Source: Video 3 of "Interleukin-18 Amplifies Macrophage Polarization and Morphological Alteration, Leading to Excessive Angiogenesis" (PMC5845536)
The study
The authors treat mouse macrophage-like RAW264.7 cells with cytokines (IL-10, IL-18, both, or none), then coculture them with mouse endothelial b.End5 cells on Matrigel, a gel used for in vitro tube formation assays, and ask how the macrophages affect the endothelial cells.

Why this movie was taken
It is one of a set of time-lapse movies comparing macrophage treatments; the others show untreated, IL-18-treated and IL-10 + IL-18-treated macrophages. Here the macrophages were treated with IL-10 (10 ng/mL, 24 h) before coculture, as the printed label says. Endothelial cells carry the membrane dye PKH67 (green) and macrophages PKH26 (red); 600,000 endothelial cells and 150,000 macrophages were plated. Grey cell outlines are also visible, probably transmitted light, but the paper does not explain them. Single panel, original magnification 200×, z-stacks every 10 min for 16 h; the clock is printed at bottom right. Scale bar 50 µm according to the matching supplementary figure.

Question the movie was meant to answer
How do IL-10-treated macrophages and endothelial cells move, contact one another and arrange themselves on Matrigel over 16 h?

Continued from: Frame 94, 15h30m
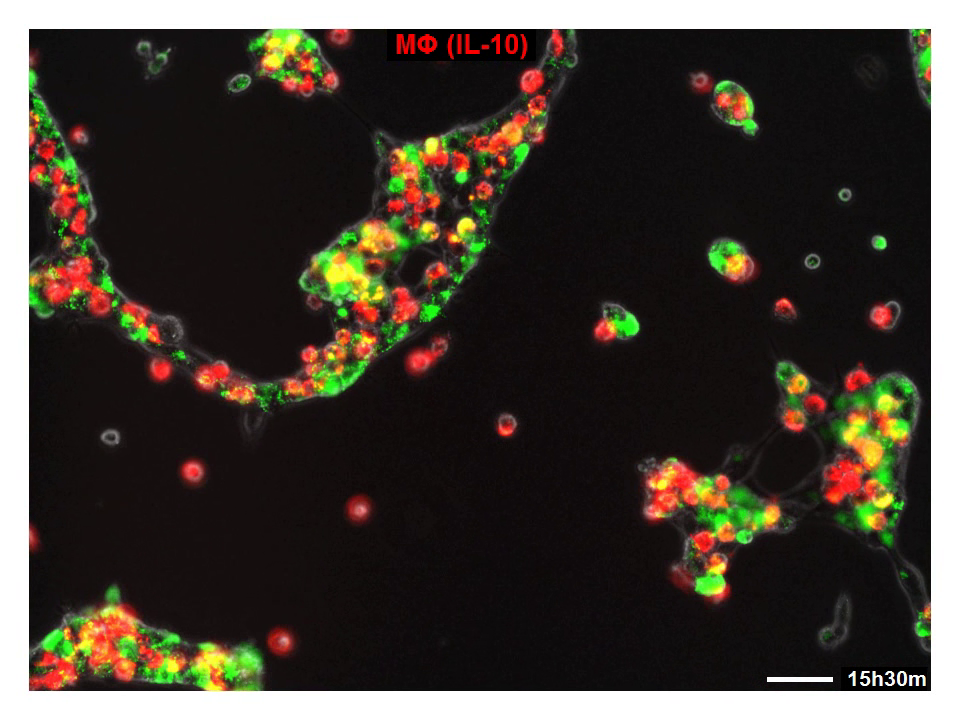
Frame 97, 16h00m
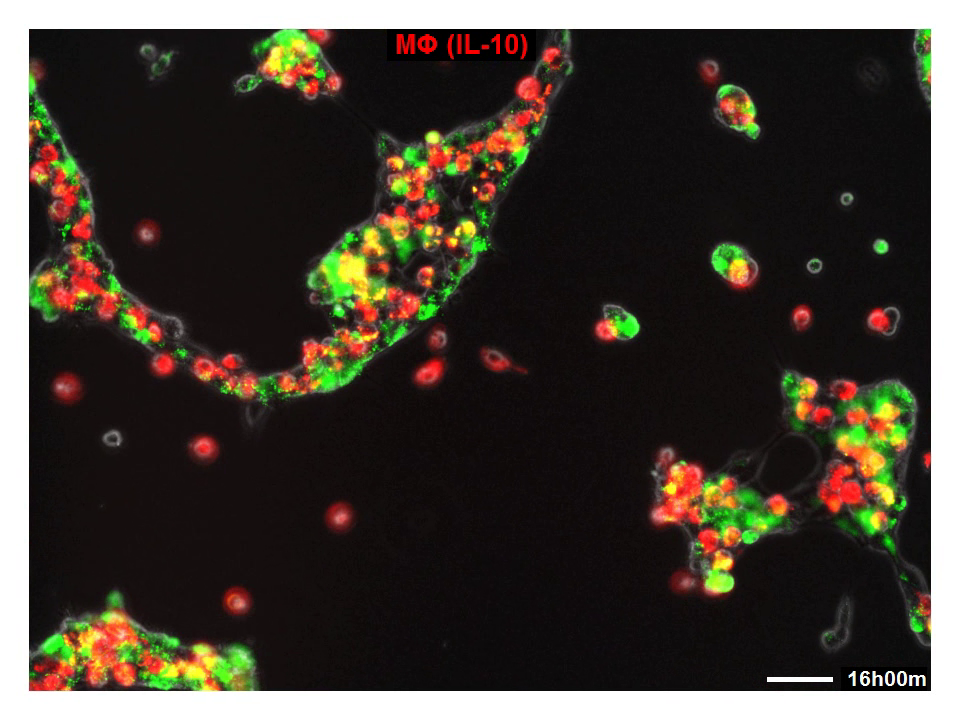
The endothelial cells finish the recording still contracting: the small remaining space in the central network is nearly obliterated by cells and fine processes. This argues against a maintained lumen there. The long cord barely shifts, and the thread from the upper corner of the central network to the uppermost cluster holds. In the sparser region, the upper arm beside the loop is pulled against the neighbouring mass, while the loop stays open. Continued actomyosin traction probably explains this condensation.

Macrophages remain motile. One leaves the left cord by 15h40 and crosses the enclosed gel while round; another moves toward the central network, tapering with a trailing tail by 16h00. Their different directions argue against simple drift. Near the lower-left cord, the lone macrophage's dye overlap, almost invisible at 15h30–15h40, returns at 15h50. Such waxing and waning fits a small piece of endothelial material, ingested or attached, turning in and out of focus.

By 16h the two populations form shared cords and clusters, but whether IL-10 conditioning shaped them requires the comparison movies.

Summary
At 0h00m, endothelial cells and macrophages lie mostly round and scattered on the gel. Macrophages move first, with steps about twice those of endothelial cells, and small mixed clusters form by about 2h. Endothelial cells then spread, mainly where neighbours are close, and link into cords by 3h50–5h30, probably through integrin adhesion, cell contacts and traction on the matrix. Between about 6h50 and 10h10 they bridge clusters, tie cords together and enclose cell-free spaces; sparser regions follow the same course later. One weakly labelled cell appears to divide at 8h00–8h10. From about 9h40 contraction increasingly dominates, although a few links still form. Cords thicken, the long cord is drawn toward the central network, and that network's main space shrinks from about 7,000 µm² at 8h00 to 5,700 at 9h40, 3,000 at 12h00 and a few hundred by 15h30, nearly filled at 16h00. Sustained actomyosin traction with persistent junctions would explain this, but neither was measured. Macrophages join, slide along, leave and rejoin throughout. By 16h00 most sit within mixed cords and masses, while a few roam the gel. Some isolated endothelial cells never join.

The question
The movie answers the descriptive question clearly in outline, but its mechanisms only partly. Macrophages move early and make repeated, often brief contacts; endothelial cells move mostly by spreading, bridging and contracting together. The arrangement passes from scattered cells (0h00m) to mixed cords (5h30), a looped mesh (9h40–10h10), a tightened network (12h00) and compact mixed masses (16h00). Some endothelial links form or persist without a macrophage at that site, as at 5h30 and 8h50–9h30, so continuous contact is not needed there; secreted signals remain possible. Most dye overlaps that can be followed clear when cells separate, but a few persist. The companion movies, with untreated, IL-18-treated and doubly treated macrophages, also go from scattered cells to mixed clusters that contract, so that course is not particular to IL-10. At 16h cells still cover more of the field here (about 21% against 14–15%), consistent with a more extensive network. With one field per treatment, this is not proof of an IL-10 effect; replicates and endothelial cells cultured alone are needed.

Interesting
First, the endothelial loops are transient: the central space closes between 8h20 and 16h00. Traction may outweigh matrix resistance, though inward migration could contribute. I am confident of the closure, less so of its cause. In other endothelial cultures, blocking myosin at plating prevents networks from forming on synthetic fibres (PMC6327038), but that does not test closure; blebbistatin added after loops form, plus beads in the gel to map strain, would.

Second, macrophages exchange partners yet accumulate in cords. Cords may hold them through adhesion or attraction, or contraction may simply gather them. The exchange is clear; selective retention is moderately likely. Single-cell tracking of dwell times, with integrin blockade or inert cell-sized beads as passive controls, would separate these.

Third, a few macrophages seem to carry endothelial material. One holds a small, bright PKH67 body within its outline from about 2h30, and another leaves a cluster by 9h00 with a PKH67-positive ring and keeps it to at least 13h50 while crossing open gel. They may have ingested fragments, but attached fragments are possible; I am fairly confident that material is carried, less so that it is inside. Genetically encoded endothelial and macrophage reporters, a pH-sensitive uptake probe and confocal sections would test this.

